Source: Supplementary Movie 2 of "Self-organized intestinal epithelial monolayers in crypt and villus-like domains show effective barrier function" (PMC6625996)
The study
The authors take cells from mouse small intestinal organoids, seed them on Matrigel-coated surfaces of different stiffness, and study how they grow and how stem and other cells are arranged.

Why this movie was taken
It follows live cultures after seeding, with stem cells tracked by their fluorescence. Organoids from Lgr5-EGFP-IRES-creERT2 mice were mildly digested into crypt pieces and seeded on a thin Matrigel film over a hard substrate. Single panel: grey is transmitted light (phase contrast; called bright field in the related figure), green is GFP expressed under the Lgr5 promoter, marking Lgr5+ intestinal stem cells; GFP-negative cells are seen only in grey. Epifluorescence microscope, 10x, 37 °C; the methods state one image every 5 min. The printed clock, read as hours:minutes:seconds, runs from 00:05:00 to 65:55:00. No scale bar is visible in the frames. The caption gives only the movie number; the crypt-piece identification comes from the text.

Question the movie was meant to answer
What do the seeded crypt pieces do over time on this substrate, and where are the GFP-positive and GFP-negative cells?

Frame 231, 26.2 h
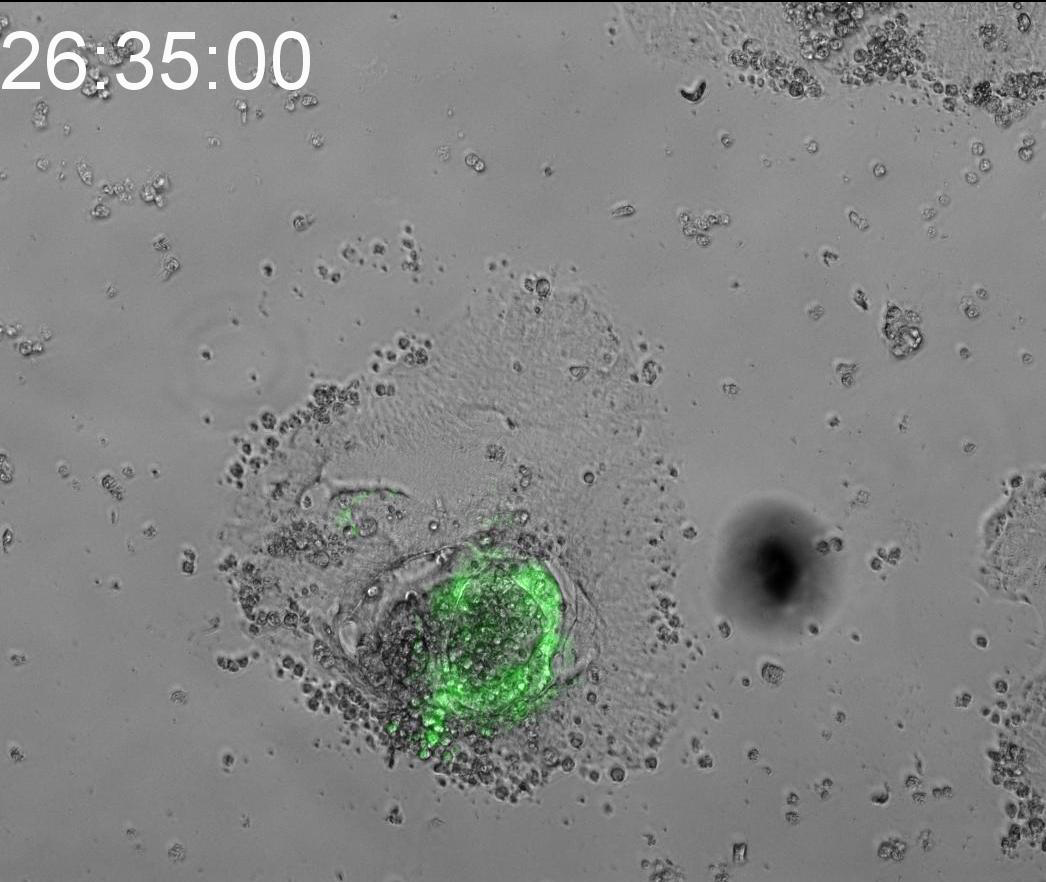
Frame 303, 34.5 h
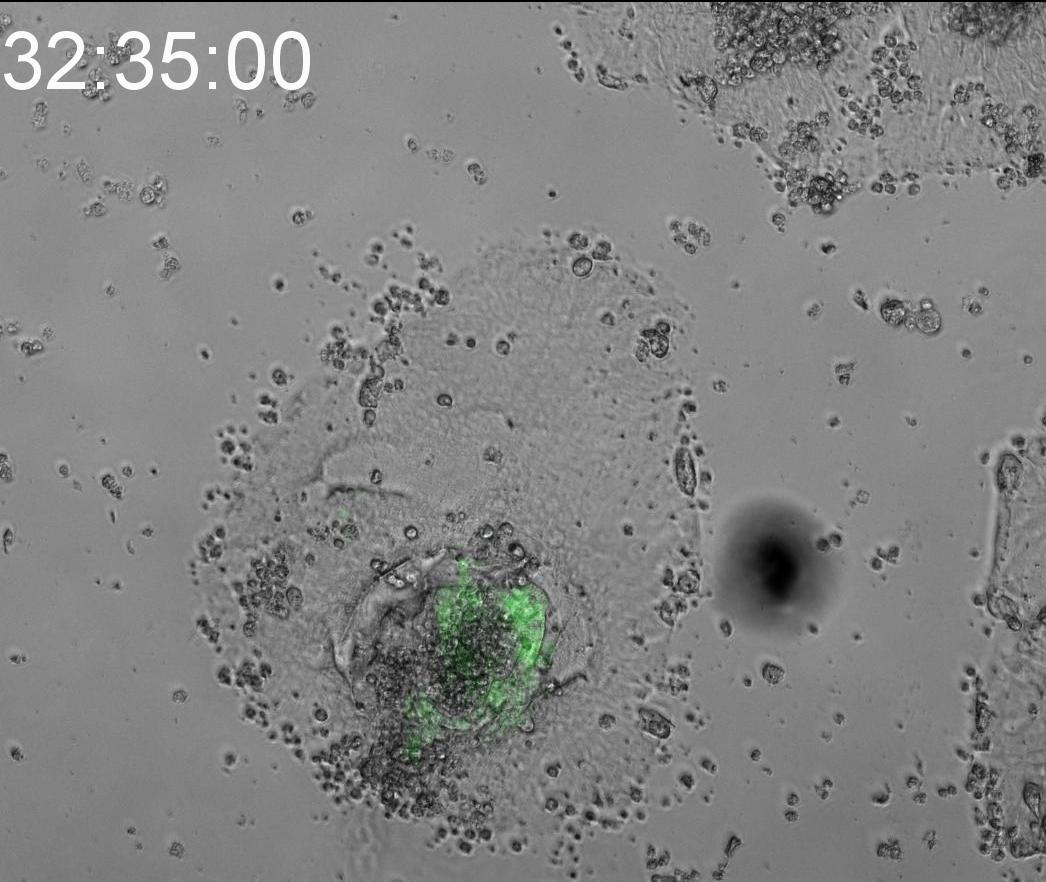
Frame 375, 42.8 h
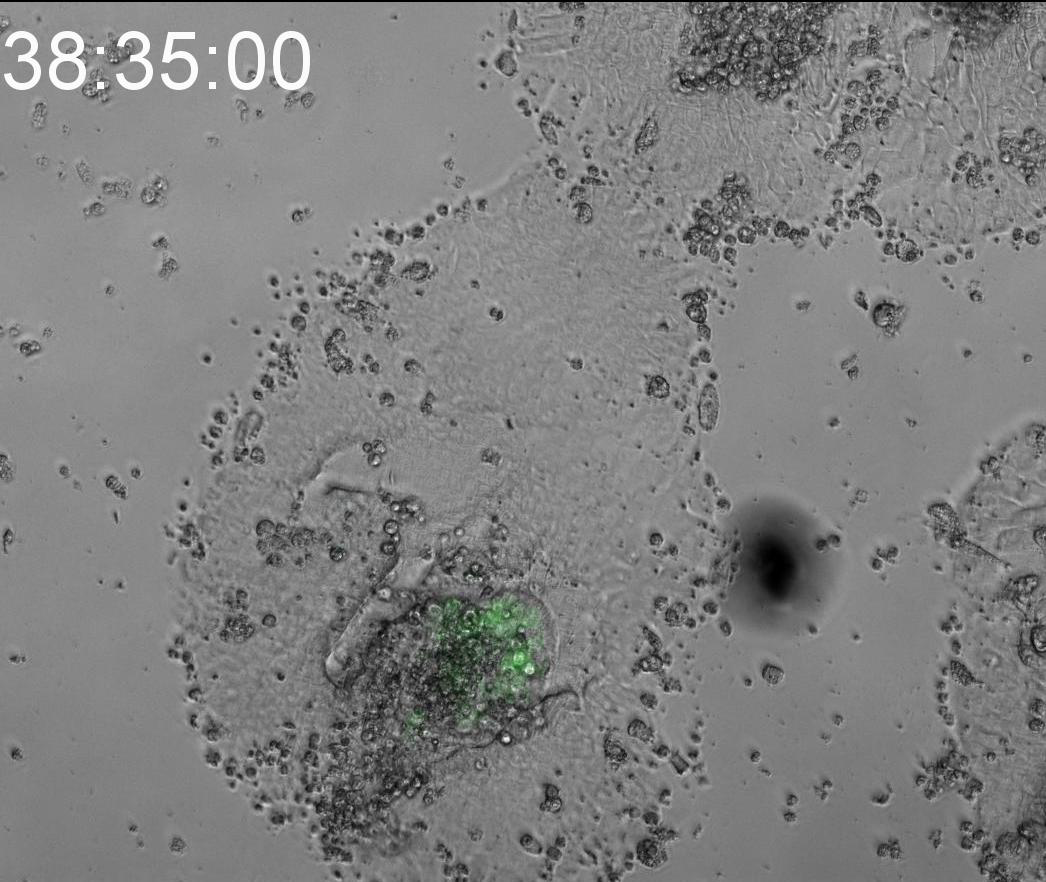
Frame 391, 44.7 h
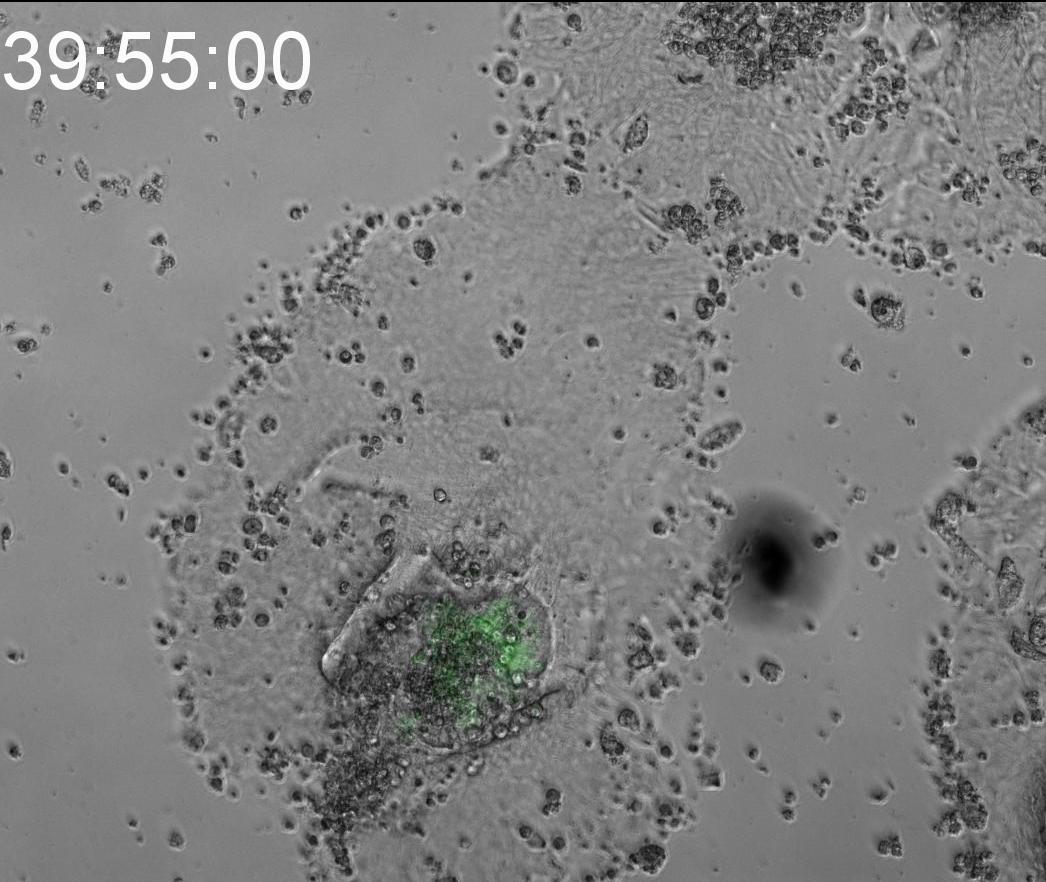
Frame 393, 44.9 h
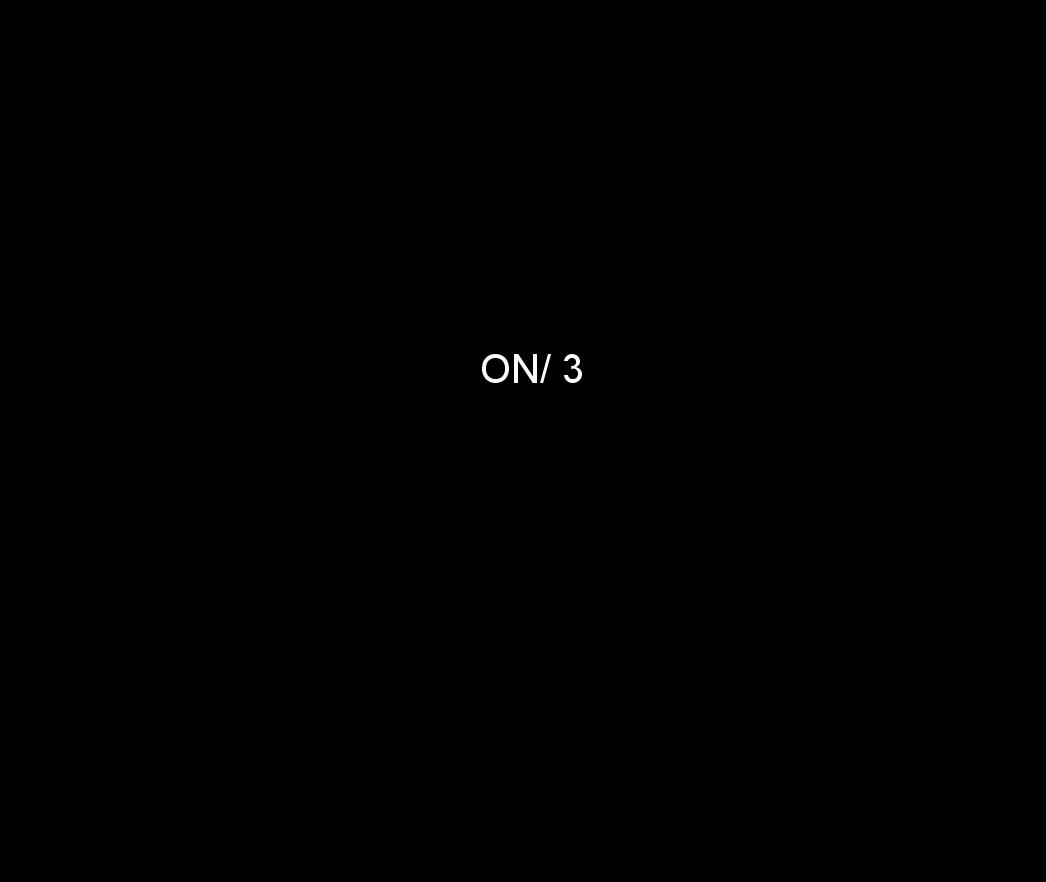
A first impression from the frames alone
A GFP-positive group that had almost vanished is visible again at the same site after the unlit interval. Seen: the far-band group loses most of its GFP between 24:00 and about 32:35. A small GFP-positive group is then visible at 51:05 at essentially the same position relative to the core and the fixed dark landmark, and it fades again by about 55:00. Inference: the same cells probably stayed put and remade EGFP in the dark, or were unmasked by new settings. Either reading weakens the idea that they had left or differentiated by 32:35. This group is a better internal test of bleaching than the core, whose shape changed during the gap. Stable EGFP and bleaching under repeated excitation are established; continuous Lgr5 expression is not shown.

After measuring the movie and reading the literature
Faded stem-cell patch returns after a recording break
In one culture, one small patch of green stem-cell-marker cells that had faded almost to nothing is visible again at nearly the same spot after an 11-hour break in recording, but the green tissue in general also brightens and the display baseline is not constant, so the movie cannot show that these cells remade the marker.

The cells lie in a fold of epithelium apart from the main stem-cell mass; the paper marks them with arrowheads at 3-8 h. The first reader saw them fade in the second recording session and return in place after the break between 40 and 51 h.

What cannot be tested comes first. There are no raw intensities, exposure values, unlit control or lineage label, and the other movie has no GFP. The cause of the return is therefore open, and everything rests on one group in one culture.

The sighting is real. The band falls from 86 to the display floor by frame 391, is 47 in the first frame after the break, peaks at 91 and fades again. Two of two returning spots lie 9 and 16 pixels from earlier ones. That is far closer than chance across the monolayer (p about 0.0001) but only modestly so within the band (p 0.028), so persistence of the band is secure and persistence of the individual cells is not. Averaging shows faint patches still present just before the break. Disappearance by 32:35 is thus not evidence that the cells had left or differentiated, as the first reader argued.

It is a weak test of bleaching. Background is clipped and the grey level changes between sessions. In the first 35 minutes of session 3, 66 of 67 tiles of green tissue gain 20-40 levels regardless of brightness, an added baseline that accompanies the ninefold growth of far-band area. This shows that the baseline can move by tens of levels, but it comes after the return and does not explain the first step. My direct estimate of a shift across the break failed its control. Real EGFP recovery, or new cells arriving as the fold fused with the core edge, remain possible. Against simple bleaching, the same band held 96 to 94 for 8.7 h in session 1, although exposure may have differed.

Far-band cells may lose marker faster than others: 10 of 11 patches end below the median of equally bright patches. But ranges overlap, the patches adjoin, and 2 of 22 matched patches fade as far as the brightest one. No special biology is established.

Figure 2A omits 40-60 h, and neither the text read nor the supplement discusses the return. EGFP bleaching in live cells is well known (PMC3528736); no equivalent case was found. I score this as most likely imaging-related, display baseline or bleaching together being more probable than a change in stem-cell state.

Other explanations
1. Same cells bleached, then EGFP remade in the break (about 27%). For: fade, return, fade; position; field-wide return. Against: net stripe signal in this band held 96 (frame 76) to 94 (frame 180) over 8.7 h in session 1 at the same printed 5-min step, though exposure may differ; brightness rises during the first 40 min of renewed imaging. That the break was dark is inferred.
2. Different cells moved or folded in (about 13%). For: band and core edge are separate at 391, one arc at 396, with new GFP along the arc; position test within the band is weak. Against: 2 of 2 spots near old ones.
3. True loss then return of Lgr5-EGFP expression, selective to cells outside the core (about 12%). For: 6 of 6 far-band patches in session 3 and 4 of 5 in session 2 end below the median of equally bright patches. Against: ranges overlap (session 3: far 12, with 2 of 22 matched others at 12 or below; session 2: far 14, 1 of 11 others lower), and the far patches adjoin, so they are not independent.
4. Autofluorescent debris (about 3%). Dead cells adjoin the spots; few other debris clusters are green.

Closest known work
Nearest opened: PMC6625996 (source), same movie; describes refolding and outgrowth, not the loss and return of this group.
PMC3528736 (opened): EGFP in live HEK cells bleaches several-fold faster in medium containing riboflavin. Same: EGFP fading under repeated light. Different: no pause-and-return, no Lgr5.
PMC7871415 (abstract only): correction of intensity decay in time-lapse.
PMC6937314 (abstract only): culture of Lgr5-EGFP-high cells.
Left as new: only the single sighting that one far-band group fades, returns after a break and fades again. No equivalent in 6 searches; a limited search.

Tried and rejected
First scripts ran out of memory.
Withdrawn after testing: that about half of the return is explained by a measured offset across the gap (alignment r 0.43; wrong shifts give similar gains).
Withdrawn: that session 2 starts with the same uniform baseline rise (21 of 58 tiles).
Narrowed: selective fading, first based on one bump and one tail; with 22, 42, 11 and 23 matched patches the far band is at the low end but not separate.
Rejected: pure gain as the cause of the session-3 rise; complete disappearance before the gap. A phase-contrast focus change is not seen (sharpness 6.3-6.5 over frames 396-418), but the GFP focal plane is untested.
Failed: registration across the first gap. Core/far ratios not used because the core is partly saturated.

